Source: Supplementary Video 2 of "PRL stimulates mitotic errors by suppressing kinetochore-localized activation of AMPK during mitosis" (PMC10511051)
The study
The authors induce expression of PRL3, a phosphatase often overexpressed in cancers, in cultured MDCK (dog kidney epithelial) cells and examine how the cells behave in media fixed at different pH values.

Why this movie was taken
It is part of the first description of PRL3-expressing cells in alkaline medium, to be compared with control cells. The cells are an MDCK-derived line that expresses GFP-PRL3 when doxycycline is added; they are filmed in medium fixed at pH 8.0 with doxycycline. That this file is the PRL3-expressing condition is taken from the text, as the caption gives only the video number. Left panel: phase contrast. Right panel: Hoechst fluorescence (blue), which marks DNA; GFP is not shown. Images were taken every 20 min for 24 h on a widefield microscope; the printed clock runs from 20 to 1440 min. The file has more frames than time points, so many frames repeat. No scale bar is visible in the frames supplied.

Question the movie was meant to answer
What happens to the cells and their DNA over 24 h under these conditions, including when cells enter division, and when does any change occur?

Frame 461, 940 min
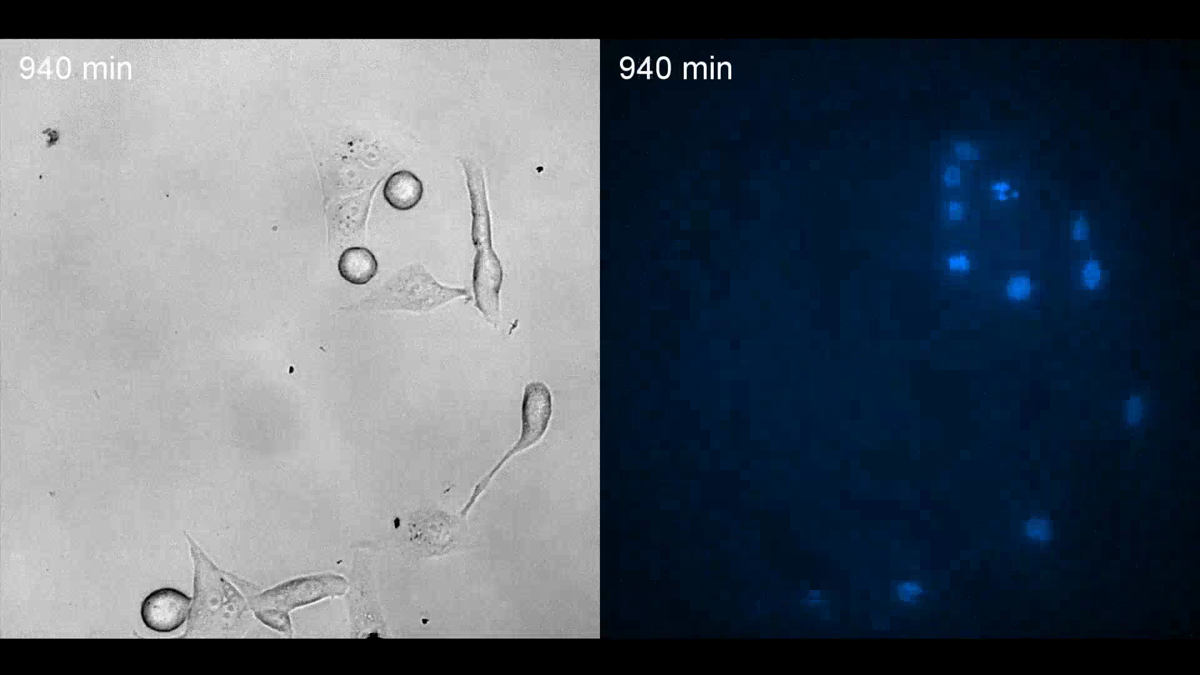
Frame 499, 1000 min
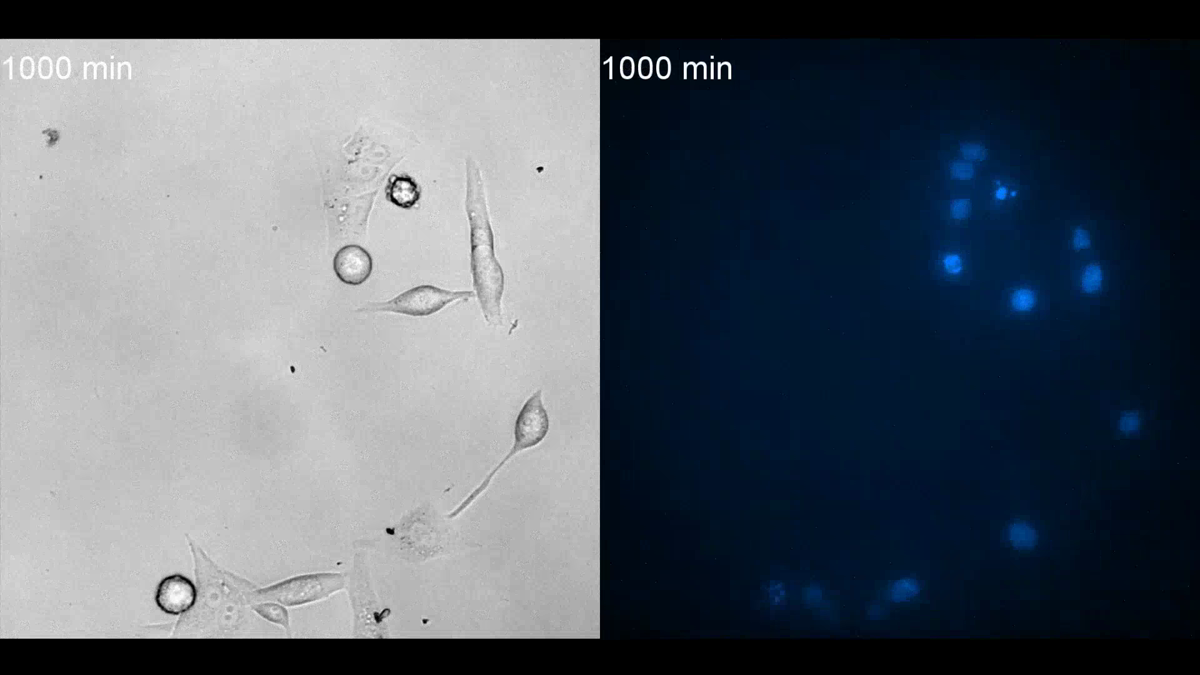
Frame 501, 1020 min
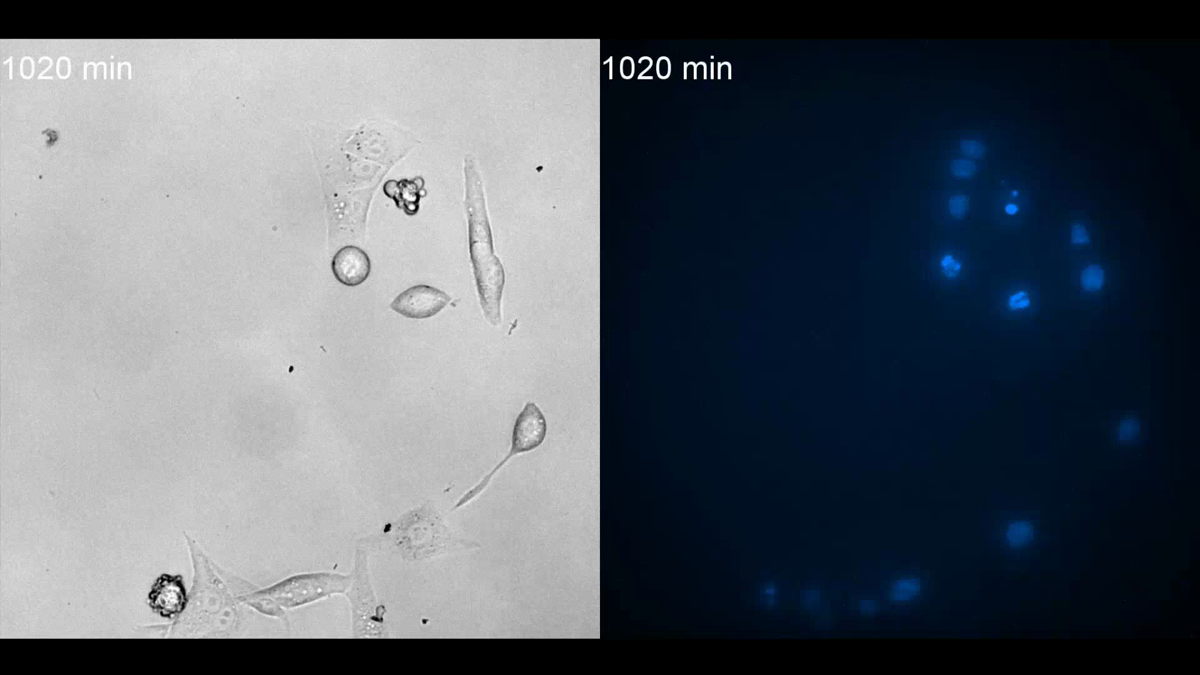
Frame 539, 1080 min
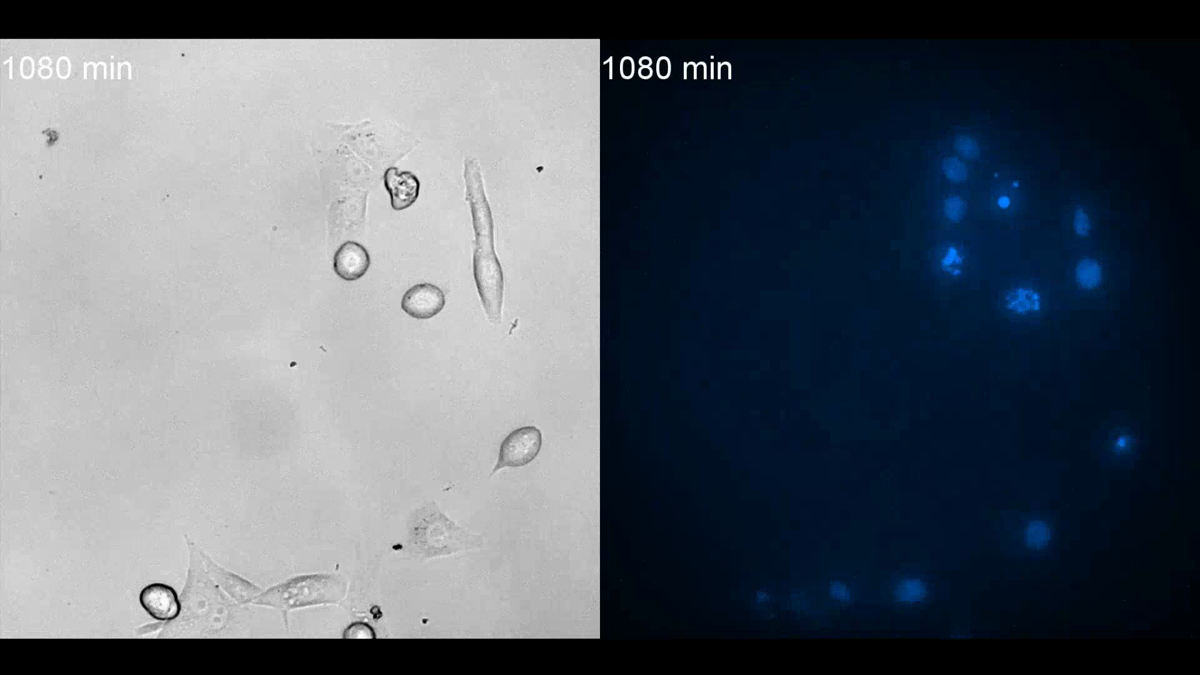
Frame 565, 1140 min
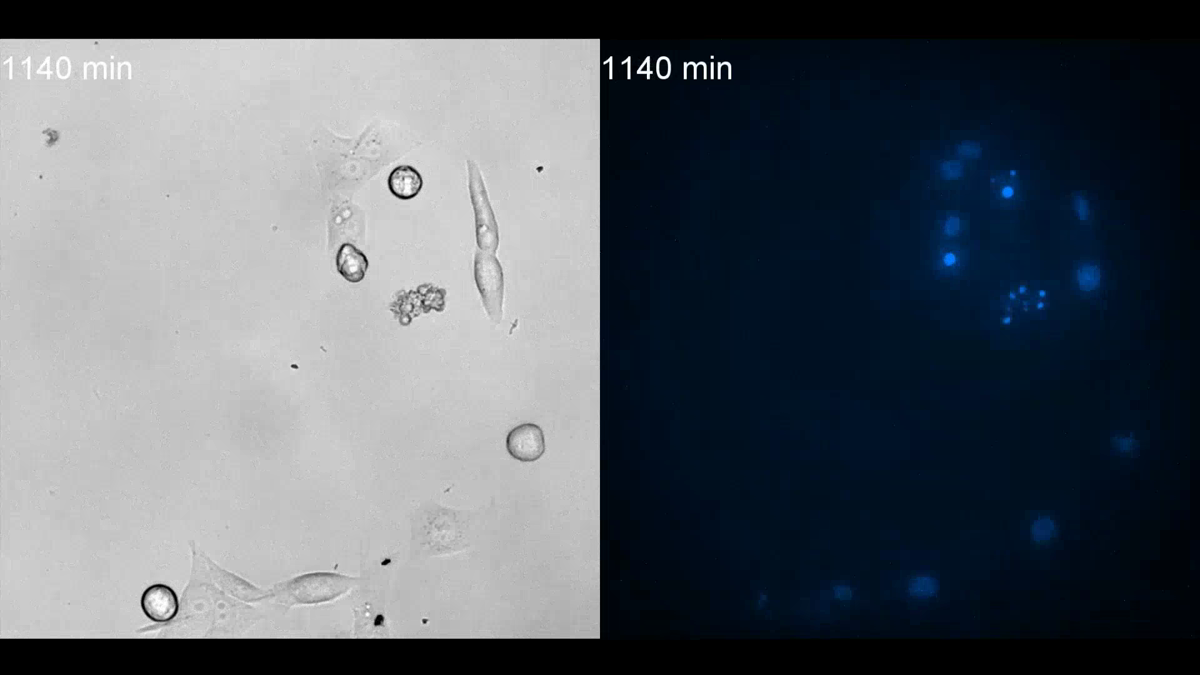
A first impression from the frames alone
Chromosomes gather in a ring, scatter, and the cell still furrows before both lobes die. Seen: the DNA forms a ring-like mass at about 1040 min and disperses into many clumps by 1080 min. By about 1100-1120 min the cell splits into two lobes with ragged DNA and material between them, and both lobes bleb by 1140 min. Established: scattering after alignment can follow cohesion fatigue or spindle collapse, and furrowing with unaligned chromosomes implies that the checkpoint was lost or overridden. Inference: arrest is not the only fate, and aberrant exit may be lethal within about 40 min. Whether the ring was a true prometaphase rosette is uncertain.

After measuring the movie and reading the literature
Doomed cell seems to divide before dying
In one of five rounded cells that died late in this movie, the chromosomes formed a ring, spread out, and the cell pinched into two lobes that both held DNA about 40 minutes before it broke up; the paper prints these images but describes them only as a cell dying during mitosis.

The tests that would decide the mechanism (cyclin B1, spindle, furrow and caspase markers at 1-2 min intervals) cannot be run here. What follows concerns one cell: 1 of 5 rounded late deaths in this movie. A second of the five lobes only while already blebbing, and three do not lobe.

The first reader's description of that cell holds. The movie repeats each 20 min image about ten times, so the event rests on about eight real images. At 960-1000 min the nucleus is an ordinary disc. At 1040 and 1060 its DNA is a ring: centre-to-rim brightness falls from about 1.2 to 0.85 and 0.71, below all 128 interphase nuclei measured the same way; 1020 only equals their minimum. At 1080 the DNA spreads by about 40% into some seven clumps, lengthening along the later division axis. At 1100 there are two lobes with a 42/58 share of displayed DNA signal and a faint connection; at 1120 the pair is larger and flatter. Both bleb at 1140, with compact DNA balls, and one shrunken outline remains by 1180.

Seen: the order of shapes, with lobing 20-60 min before general blebbing. Inferred, about 60%: the lobing was attempted cytokinesis. Several observations count against this. The left lobe is already ragged at 1100, the lobes rejoin, and a flat cell that never rounded also shows a two-ball outline when it dies at 1280. That the flattening resembles normal daughters is judged by eye.

The first reader's mechanism is only partly supported. Cohesion fatigue fits poorly: in the study read, scattered cells stay mitotic at least 8 h and exit without anaphase, whereas lobes here follow spreading within about 40 min. A weakened checkpoint agrees with the paper's reduced BubR1 and Mad2 at pH 7.5, but this movie does not test it, nor whether exit caused death. The ring may be a long prometaphase ring or a tilted plate seen end-on.

In Video 1, four of four inspected divisions are normal.

The paper prints this exact cell, arrowed, in Fig. 1A, its times 40 min later, as a cell dying during mitosis, and reports 14 of 20 such deaths. Its text leaves out ring, scatter and furrow; its Supplementary Table 1 was not available. Death after exit with misaligned chromosomes and a weak checkpoint is known, though slower. What remains is small: the paper's death class may mix death in mitosis with death on exit.

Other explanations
1. Apoptotic lobing rather than cytokinesis, about 30%. For: ragged left lobe at 1100, the 1160 cell lobing with blebs, the two-ball dying flat cell at 1280, later merging. Against: mostly smooth lobes with DNA in both and enlargement at 1120, before general blebbing.
2. Cohesion fatigue before exit (first reader's option), below 10%. Against: in PMC3149067 scattering follows mitosis at least twice normal length, scattered cells persist at least 8 h and exit in a non-anaphase-like way; here spread-to-lobes is at most about 40 min. Chromatids not resolved, so not excluded.
3. Spindle collapse or multipolar anaphase, about 15-20%, overlapping with the main account. For: about 7 clumps at 1080 and two clumps in the right lobe. Not resolvable.
4. Ring: long prometaphase rosette or equatorial ring, against a plate seen end-on from a tilted spindle (paper reports tilt). Separation within the image plane mildly disfavours a vertical spindle. Cannot tell.
5. Hoechst light damage: the control movie with the same staining and cadence divides normally, so light alone is unlikely; combination with PRL3 untested.
6. Compression, repeated frames, clipping: rejected for the ring and lobes.

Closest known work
Nearest: PMC10511051 (source, opened): same cell, printed and arrowed. What is left as new is only the reading that the bilobed stage was an attempted division before death, in one cell.
PMC4506520 (opened, passages): CENP-E plus BubR1 knockdown in HeLa permits cytokinesis with misaligned chromosomes and post-mitotic apoptosis. Same: weak checkpoint, exit, death. Differs: effect at 24 h or later, p53-mediated.
PMC3149067 (opened, passages): chromosome scattering after metaphase arrest. Differs: lasts hours, exit not anaphase-like.
PMC5832872 (opened, passages): prometaphase rosette and equatorial ring, normal stages lasting minutes in HeLa. Differs: here seen in two to three images 20 min apart.
PMC5117205 (opened, passages): PRL-3 in MDCK cysts accelerates cytokinesis and does not alter spindle orientation; no scattering or death described in the passages read.
PMC4980451 (abstract only): PTEN loss, short spindles, misalignment, catastrophic mitotic failure.

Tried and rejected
Ring as clipping or compression: rejected. Ring as a general feature of late PRL3 mitoses: not supported; the (352,262) cell never fell below index 1.01, (400,188) never below 1.10, (527,440) never below 1.29. Cohesion fatigue as leading account: disfavoured on timing. Automatic rounded-cell count used only to locate mitoses; it misses bilobed or flat stages. Absolute DNA totals not interpreted: displayed sums vary from about 32,000 to 64,000. Not run: flattening measured in normal daughters; sister chromatid, cyclin B1 or furrow-marker tests.

